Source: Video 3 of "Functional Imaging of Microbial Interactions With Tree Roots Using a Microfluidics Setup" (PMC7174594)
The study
The authors build a microfluidic device, the RMI-chip, in which seedling roots (mainly trembling aspen, Populus tremuloides) grow in channels on a glass coverslip under a continuous supply of nutrient solution, so that live roots and added root bacteria can be imaged repeatedly.

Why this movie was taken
It is part of setting up the device. The authors needed a nutrient flow suitable for keeping seedlings growing, and tested different rates. Here Johnson's nutrient solution is supplied at 0.02 µL/min from the side channel at the top of the image. The view is a single greyscale panel, apparently transmitted light, with no fluorescent marker, of one root tip in the growth channel (nominally 800 µm wide). The legend does not name the species; the accompanying text concerns aspen. No bacteria are mentioned. The printed clock runs from 0.57 to 1.72 s over about 14 frames. A scale bar is drawn, but its length is not stated for this movie.

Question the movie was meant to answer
What happens to the root tip and the material around it while nutrient solution enters the channel at this rate?

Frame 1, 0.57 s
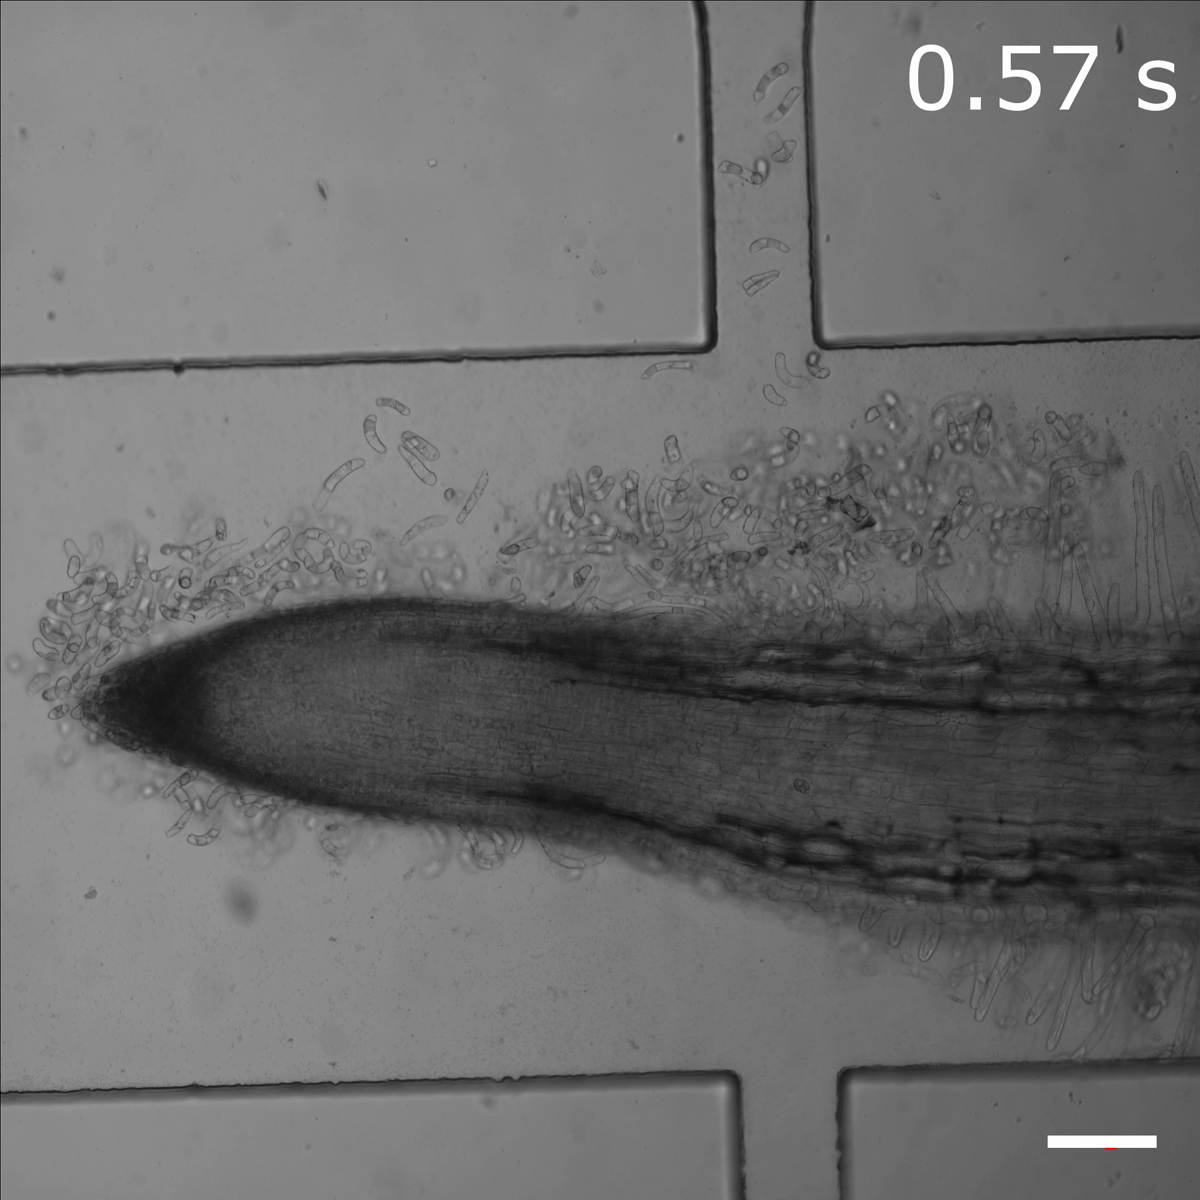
This is a living, probably aspen, root tip built to push through soil. Its cap covers the meristem, whose small, dense cells divide to supply both the cap and the root body; behind it, cells elongate in files and then differentiate. The cap and meristem lie in the tapered, optically dense end, long cell files run behind them, and epidermal cells farther back have already grown root hairs on both flanks. The dark streaks along the outer tissue are probably gas-filled spaces between cortical cells.

The root has shed many border cells, the separate, often curved, walled cells around it. Partitions inside them look like cytoplasmic strands between vacuoles, suggesting that many are intact. In other species, such cells leave the cap when pectin between them is broken down, and often stay alive in mucilage, where they lubricate the tip and influence microbes.

Here they crowd around the cap and form a dense bank on the inlet side, reaching back to the hairs. Unstained mucilage probably holds this bank together, while a few cells lie free, some inside the inlet itself. The experiment asks whether entering nutrient solution moves these cells or disturbs the root. One frame cannot show flow, and about a second is too short to see growth.

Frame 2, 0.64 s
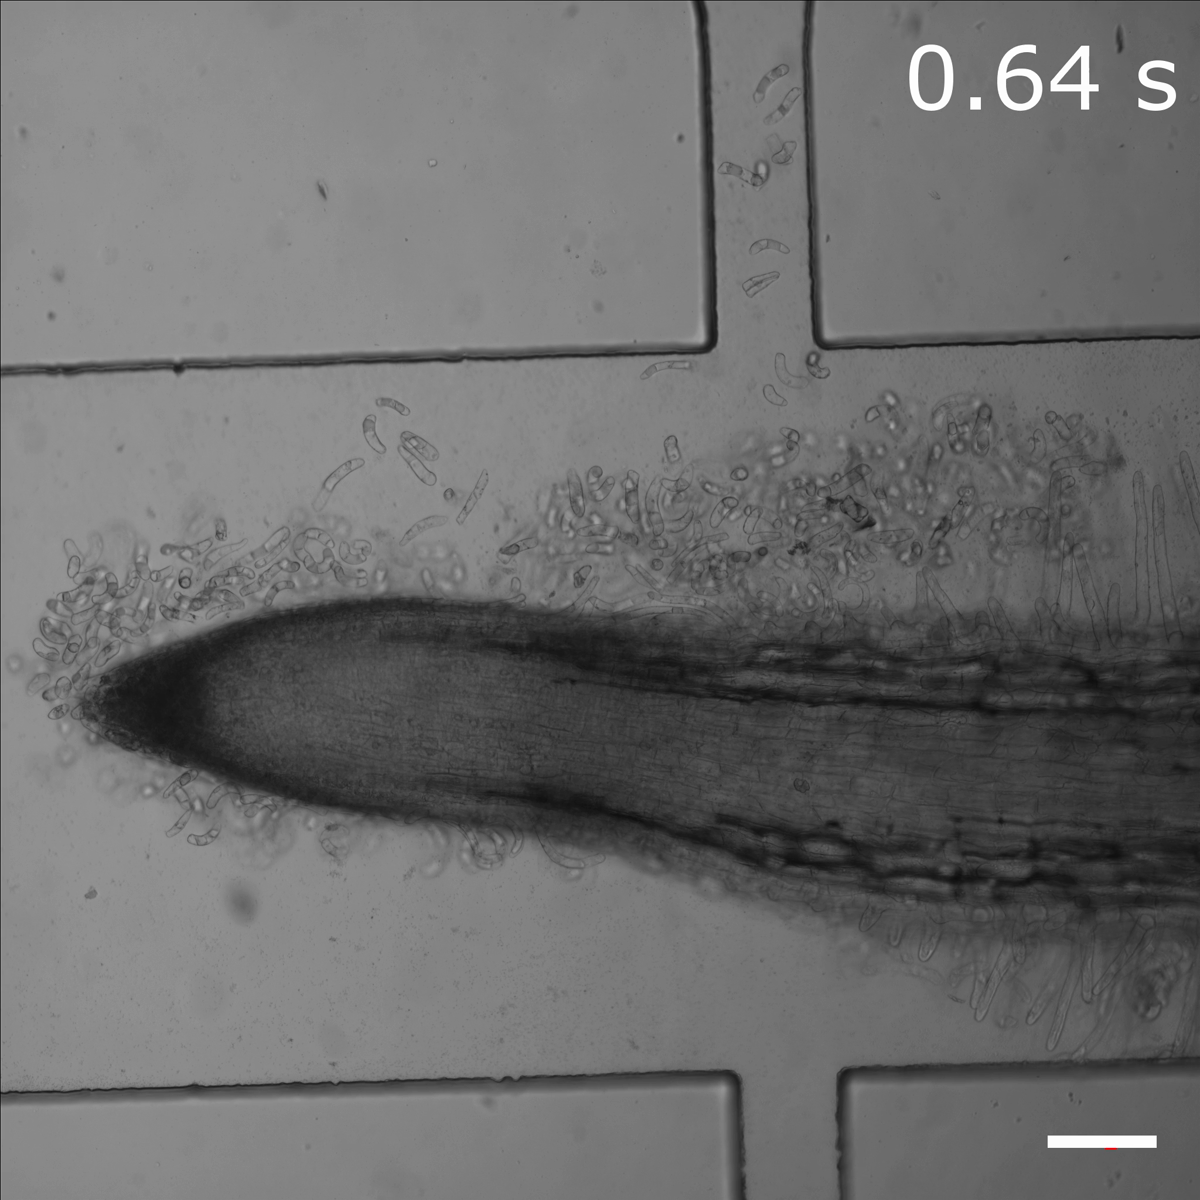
Solution in the inlet is surging toward the root, and it carries the loose border cells with it. Over these 0.07 s, the cells inside the inlet shift together by about 1 to 2 µm toward the growth channel, taking that channel as 800 µm wide. A long cell beside the inlet mouth and the loose cells in the gap above the cap shift by about half a micrometre, but toward the tip, as if solution turns that way on leaving the inlet. These cells are therefore mobile, at least over this distance.

The root, its hairs, the cap's own crowd of cells and the dense bank do not move, although the bank faces the inlet. The channel walls also stay still, so this is not the whole chip shifting.

The authors describe an 800 by 400 µm channel section. If the inlet is also 400 µm deep, the stated rate gives a mean speed of about 8 µm/s there and 1 µm/s around the root. The most mobile inlet cells move at over 20 µm/s, so this is a brief surge rather than the steady supply.

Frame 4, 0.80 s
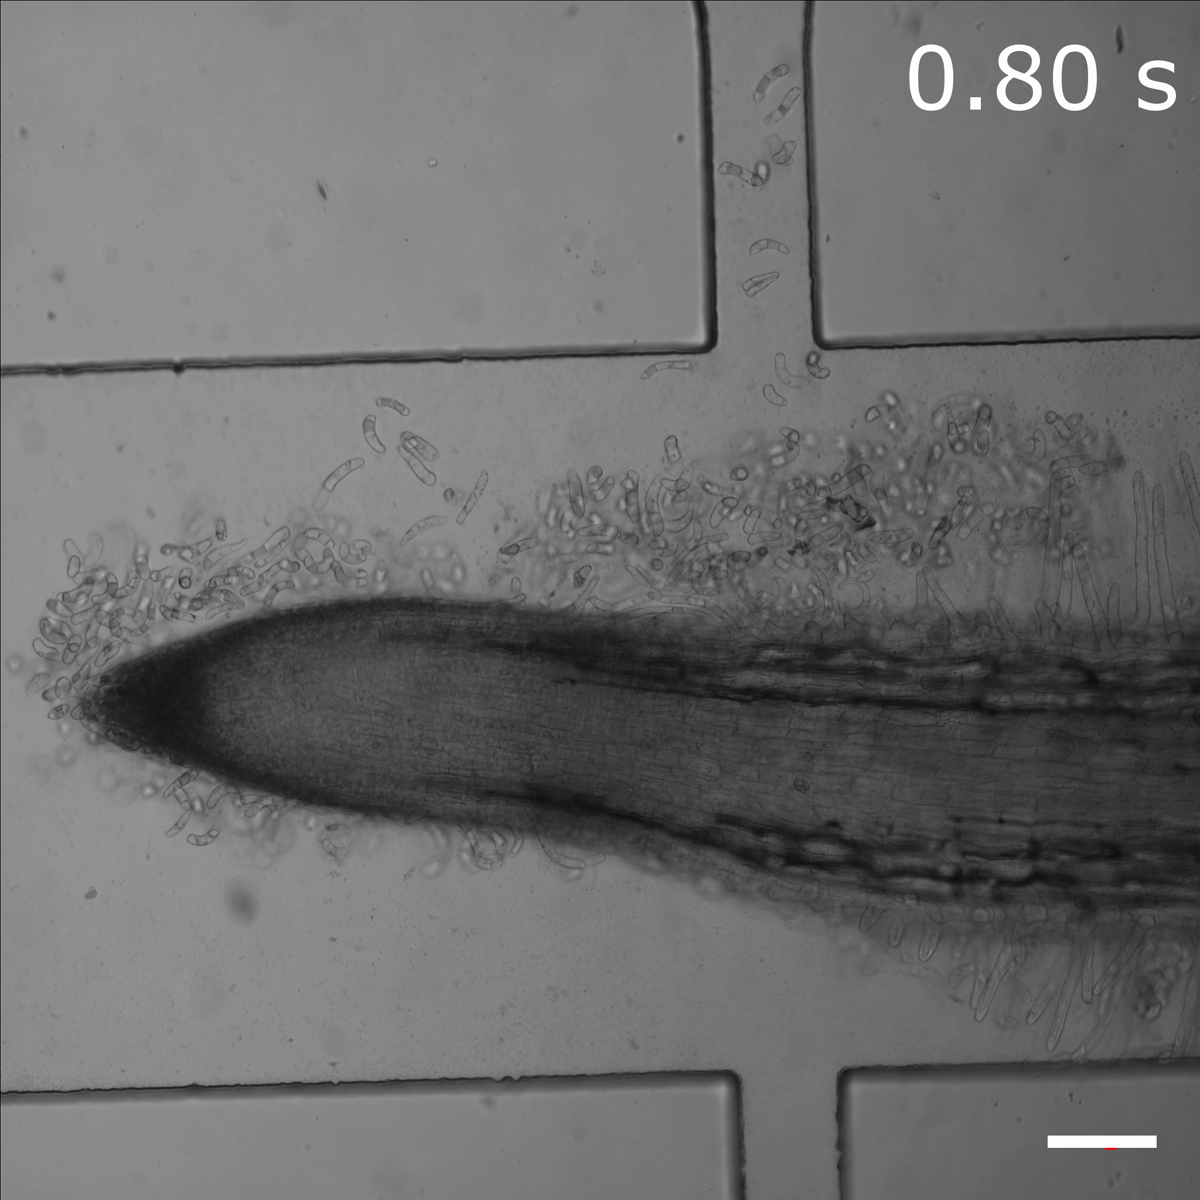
The solution has reversed, and the loose border cells are swinging back with it. The inward surge peaks at 0.72 s, when inlet cells stand 1.3 to 3.4 µm from their starting places. By 0.80 s they have come back to 0.7 to 2.3 µm. The loose cells in the gap follow at the same moments, reaching about 1 µm toward the tip and then retreating. Shared timing at two sites points to one pressure change moving the solution, not to activity of the cells, which cannot swim.

The cells differ in how far they go. A pair and an angular cell in the inlet move most, and part of the pair is out of focus, so it probably stands off the glass in faster solution. A cell close to the side wall moves less than half as far. Two cells facing the inlet mouth shift only about 0.2 µm and another at its corner none, so these are probably stuck.

The dense bank, hairs, cap and root remain still, so the surge causes no visible bending or release.

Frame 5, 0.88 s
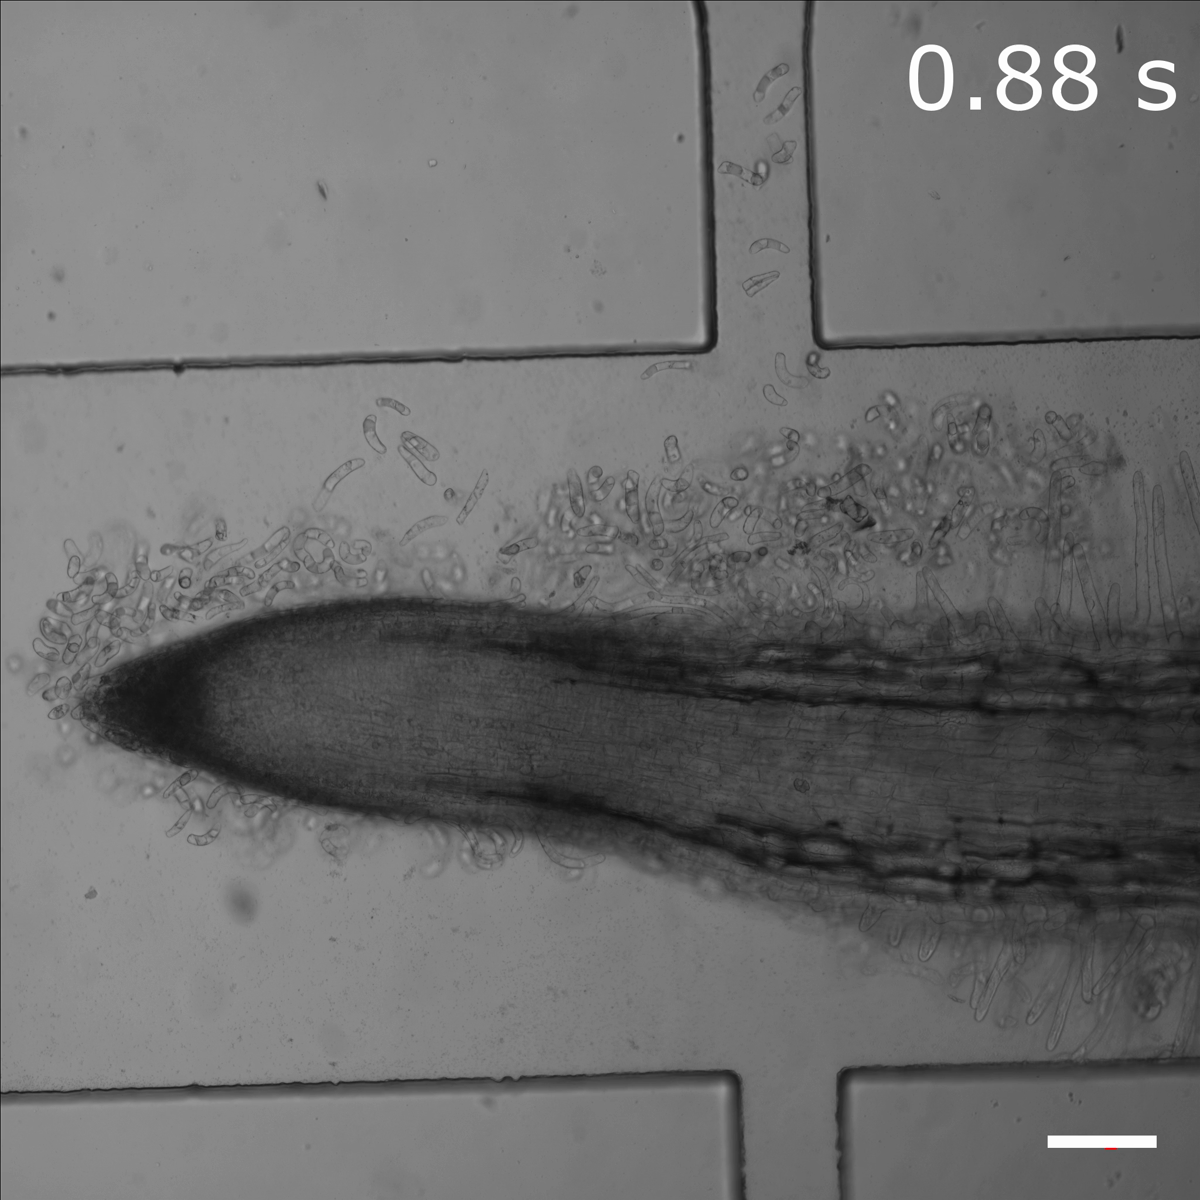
The loose border cells are still swinging back toward their starting places. Inlet cells now lie only 0.2 to 1.2 µm from where they began, and gap cells 0.4 µm or less. Their tilt and spacing hardly change because neighbours move nearly together.

Nearly all these loose cells are in focus at once, so they probably lie in one thin layer near the glass, where flow is slowest. They have settled close to the floor but are not firmly stuck to it.

The dense bank behaves differently. It mixes sharp and blurred cells, so it is stacked through the channel depth, and its upper cells should meet faster solution. Yet neither layer visibly shifts, even though the bank faces the inlet and loose cells farther away are rocking. This contrast favours cohesion, by mucilage or contact between neighbours. A packed bank would also resist flow through itself and divert solution into the open gap.

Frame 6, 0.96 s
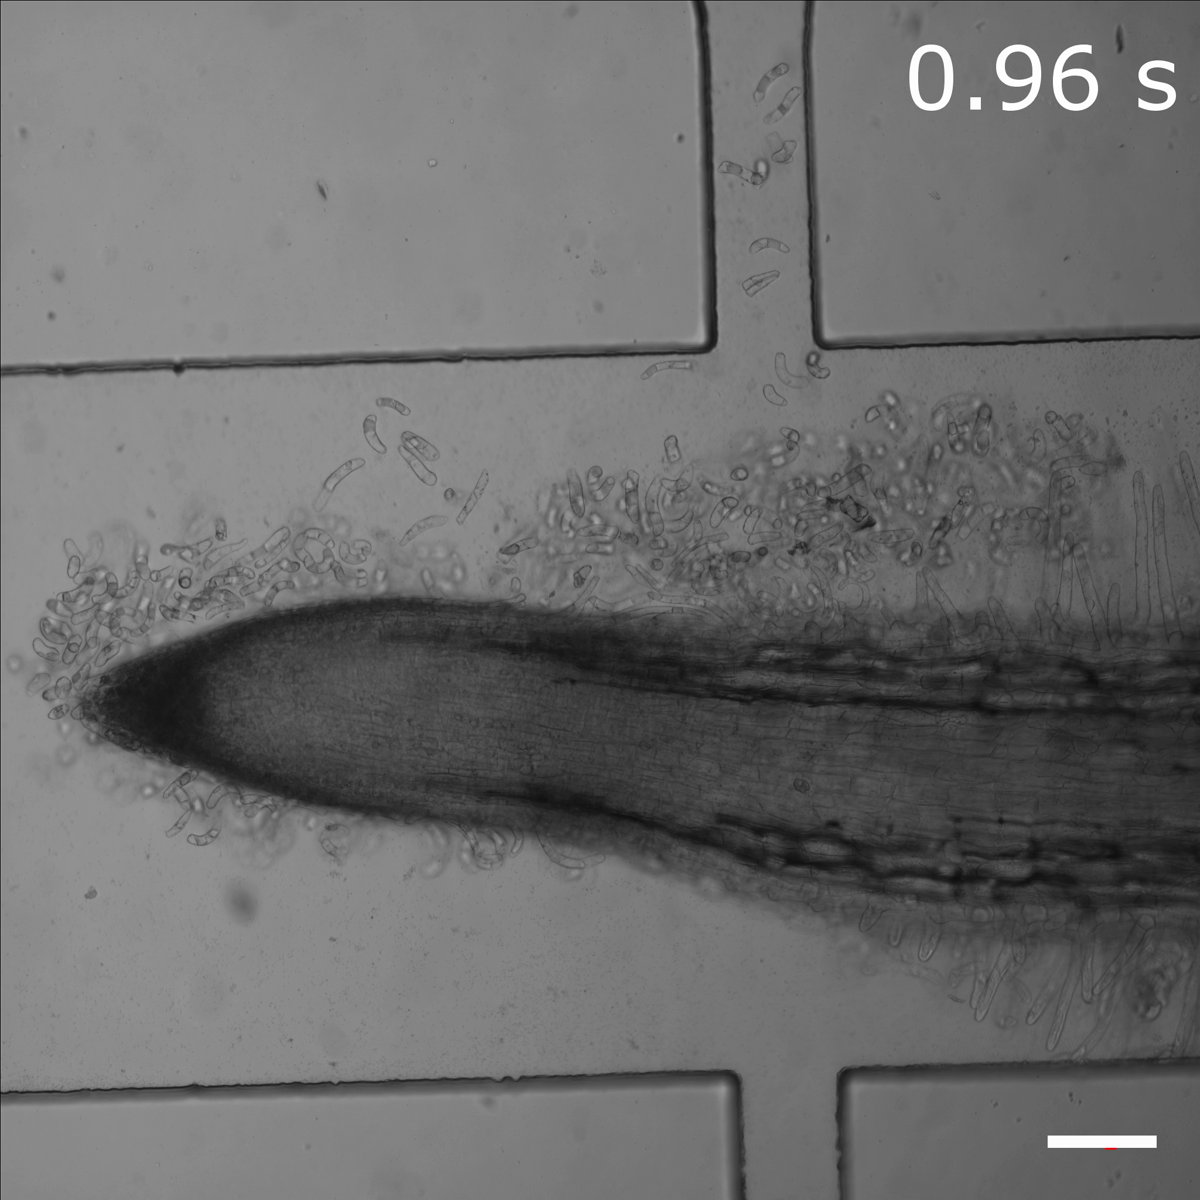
The loose border cells have completed one rocking cycle in about 0.4 s. Inlet cells are back within 0.1 to 0.5 µm of their first positions, and gap cells within about 0.1 µm. Solution is therefore going in and out by a few micrometres with little net advance. The most mobile inlet cells stop slightly short of their starting places, on the root's side, which may mean a small net movement inward.

The flank facing away from the inlet is a second test. There, curved border cells beside the cap and meristem reach into open solution, some apparently touching the root at one end. They did not swing during the cycle. They are probably held by mucilage or sheltered by the root, which lies between them and the inlet; this interval cannot separate the two.

The crosswise partitions inside these cells also hold their places. I read them earlier as cytoplasmic strands, but some could be cross-walls, which would make those bodies short files of cells shed together.

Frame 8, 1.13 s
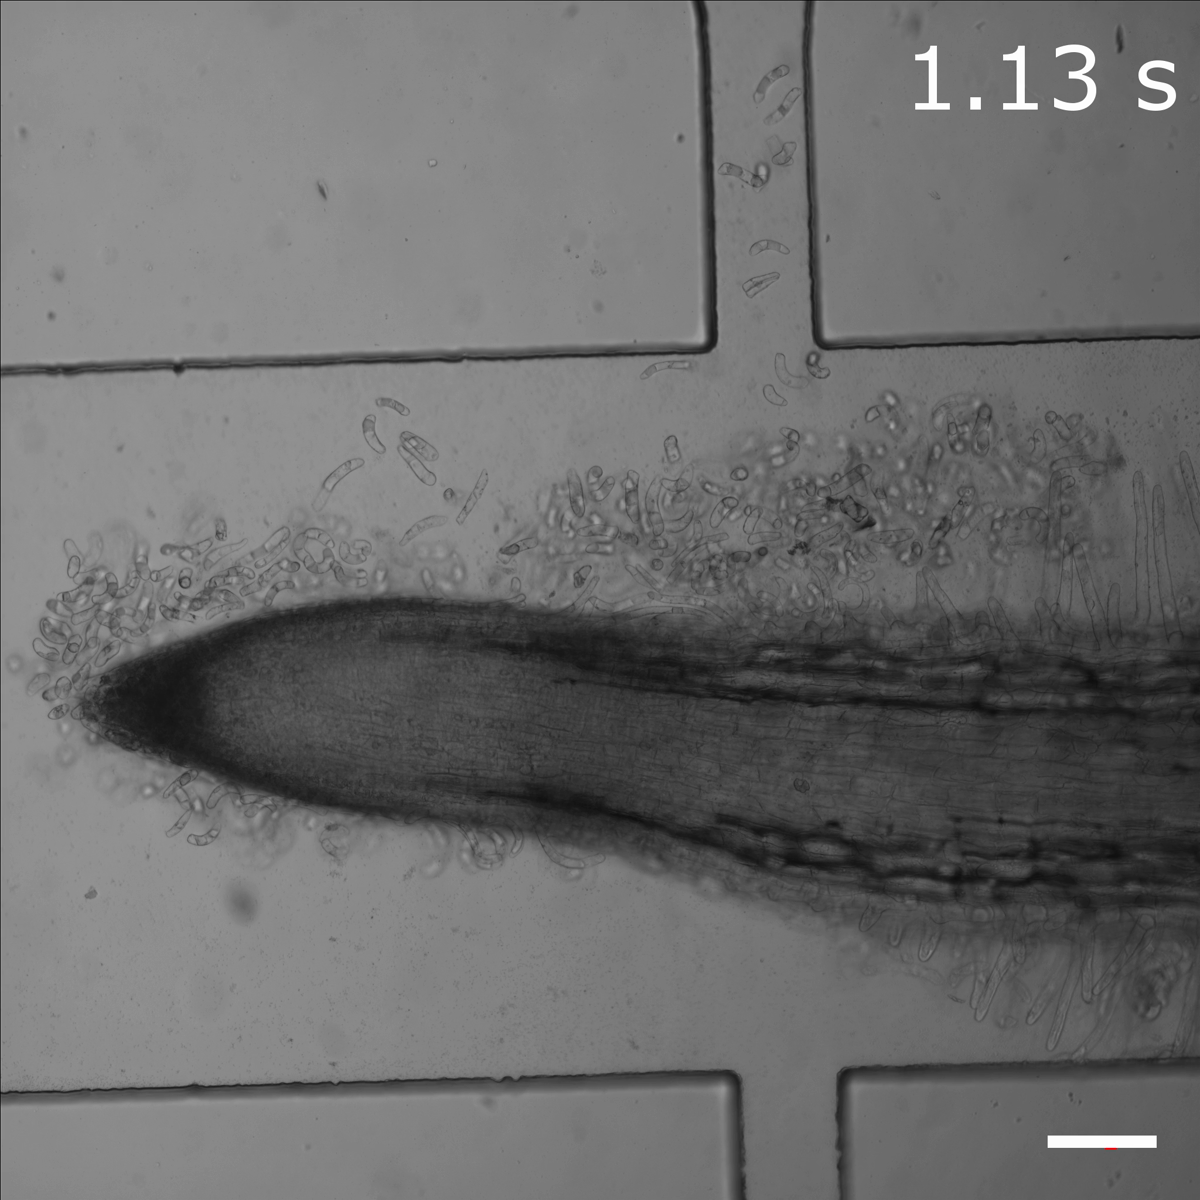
A second inward surge is at its height, and the loose border cells have been carried forward again. Inlet cells now stand 1.2 to 3.2 µm from their first positions, and gap cells up to about 1 µm toward the tip, much as in the first surge. The repeat shows a rhythmic disturbance of the solution rather than a single jolt. The bank, hairs and root again do not follow.

A motor-driven pump could cause this, because in other microfluidic systems motor vibration makes slow syringe-driven flow unsteady (PMC7231304). It need not be the supply itself: in the authors' bead movie of this chip without perfusion, the liquid also drifts back and forth by a micrometre or two.

The rocking probably adds little to nutrition, since it returns nearly the same solution. Over the 100 to 200 µm scale of the hairs, nutrient ions would spread by diffusion faster than by the mean flow of about 1 µm/s.

A few dark, crumpled bodies in the bank are probably collapsed border cells, so not every shed cell is intact.

